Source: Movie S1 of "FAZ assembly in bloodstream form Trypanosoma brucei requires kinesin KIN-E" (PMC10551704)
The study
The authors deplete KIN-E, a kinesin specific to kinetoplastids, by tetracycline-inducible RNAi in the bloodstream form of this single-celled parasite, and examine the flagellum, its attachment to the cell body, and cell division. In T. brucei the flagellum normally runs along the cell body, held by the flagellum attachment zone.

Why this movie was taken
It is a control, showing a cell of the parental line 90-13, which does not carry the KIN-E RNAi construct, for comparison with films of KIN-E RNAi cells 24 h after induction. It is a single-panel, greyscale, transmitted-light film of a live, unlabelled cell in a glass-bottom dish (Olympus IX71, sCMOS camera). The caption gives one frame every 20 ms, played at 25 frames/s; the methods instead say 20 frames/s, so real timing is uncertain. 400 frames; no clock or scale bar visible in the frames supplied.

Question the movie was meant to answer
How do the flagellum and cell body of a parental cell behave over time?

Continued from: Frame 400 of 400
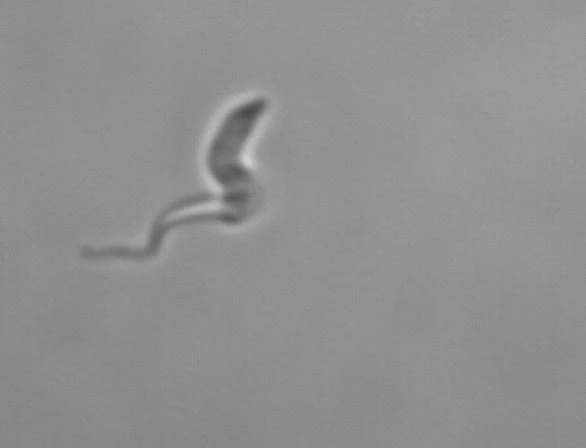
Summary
A bloodstream trypanosome moves by bending its flagellum, with dynein driving the axoneme. The flagellum attachment zone is known to couple this force to the microtubule-supported cell cortex. In this 400-frame film (about 8 s at 20 ms per frame, 20 s at 20 frames/s) the parental cell beat through nearly the whole record, with one lull at about 267–278 when its outline hardly changed. Its slender anterior, with the free flagellar tip, hooked, coiled and straightened within a few frames. Large bends repeatedly formed where this arm leaves the body, often lingered there, and ran out to the tip (95–99, 100–110, 145–150, 214–225, 322–332, 333–342, 383–392), the longest in about ten frames. The thicker body usually changed more slowly but also folded or swung abruptly (111–112, 349–350). Bends crossed both regions at 238–242, 359–363 and 396–397. The cell turned by about a quarter at 280–295 and had largely turned back by 345. It drifted about two-fifths of its length, mostly in the direction its anterior first faced; fluid or stage movement could contribute. Rolling and defocus account for some of the shape changes.

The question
The movie answers this partly. The flagellum beats vigorously and the body bends with it, as expected if the flagellum is laterally attached. No detached loop persisted in any part of the film: the rings at 107, 218–220 and 316 all opened into an arm continuous with the body, and the gap at 355 closed within a few frames. In the paper's film of a KIN-E RNAi cell, by contrast, a long strand beats free of the body in nearly every frame of the stretch examined. Attachment here is still inferred, because the unlabelled flagellum is rarely distinct from the body edge. The paired strands at 296–304, 365–373 and 398–400, some of which cross like the edges of a twisted body, leave a short or brief separation possible. One parental cell with uncertain timing cannot show how typical this is. From other work, KIN-E carries the attachment-zone protein FLAM3 into the flagellum of insect-stage cells (PMC5993322), and bloodstream cells depleted of FLAM3 detach their flagella (PMC4541047).

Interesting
First, the bends that can be followed run base to tip, the reverse of the forward-swimming beat. In other work such beats have hook-like, high-amplitude waveforms and, in unconfined culture, alternate with tip-to-base beats to give tumbling with little progress (PMC3499580). I am fairly sure of the direction of these large bends. Forward beats near 18 Hz, the rate reported there, would last under three frames at 20 ms and could be missed. High-speed tracking with verified timing, away from glass, would tell whether they alternate here.

Second, a proximal bend can be held while the distal flagellum changes shape (100–106, 334–338, 385–387), and is then released outward. Proximal and distal axoneme may bend partly independently, or the stiffer body may hold its bend passively. I am moderately sure of the pattern, less of the cause. Fast three-dimensional imaging of a labelled axoneme would test this.

Third, a small corner or projection recurs on the body, roughly a quarter to a third of the cell's length from the posterior tip (82–97, 163–168, 205–217, 319–334, 377–383), sometimes with a fine line along the body. It could be a cortical ridge or fold, the place where the flagellum leaves its pocket, or a new flagellum. A freely projecting new tip is less likely, because in bloodstream forms that tip sits in a groove of the cell body (PMC3860315). Confidence is low. Labelling the paraflagellar rod and DNA would count flagella, kinetoplasts and nuclei.

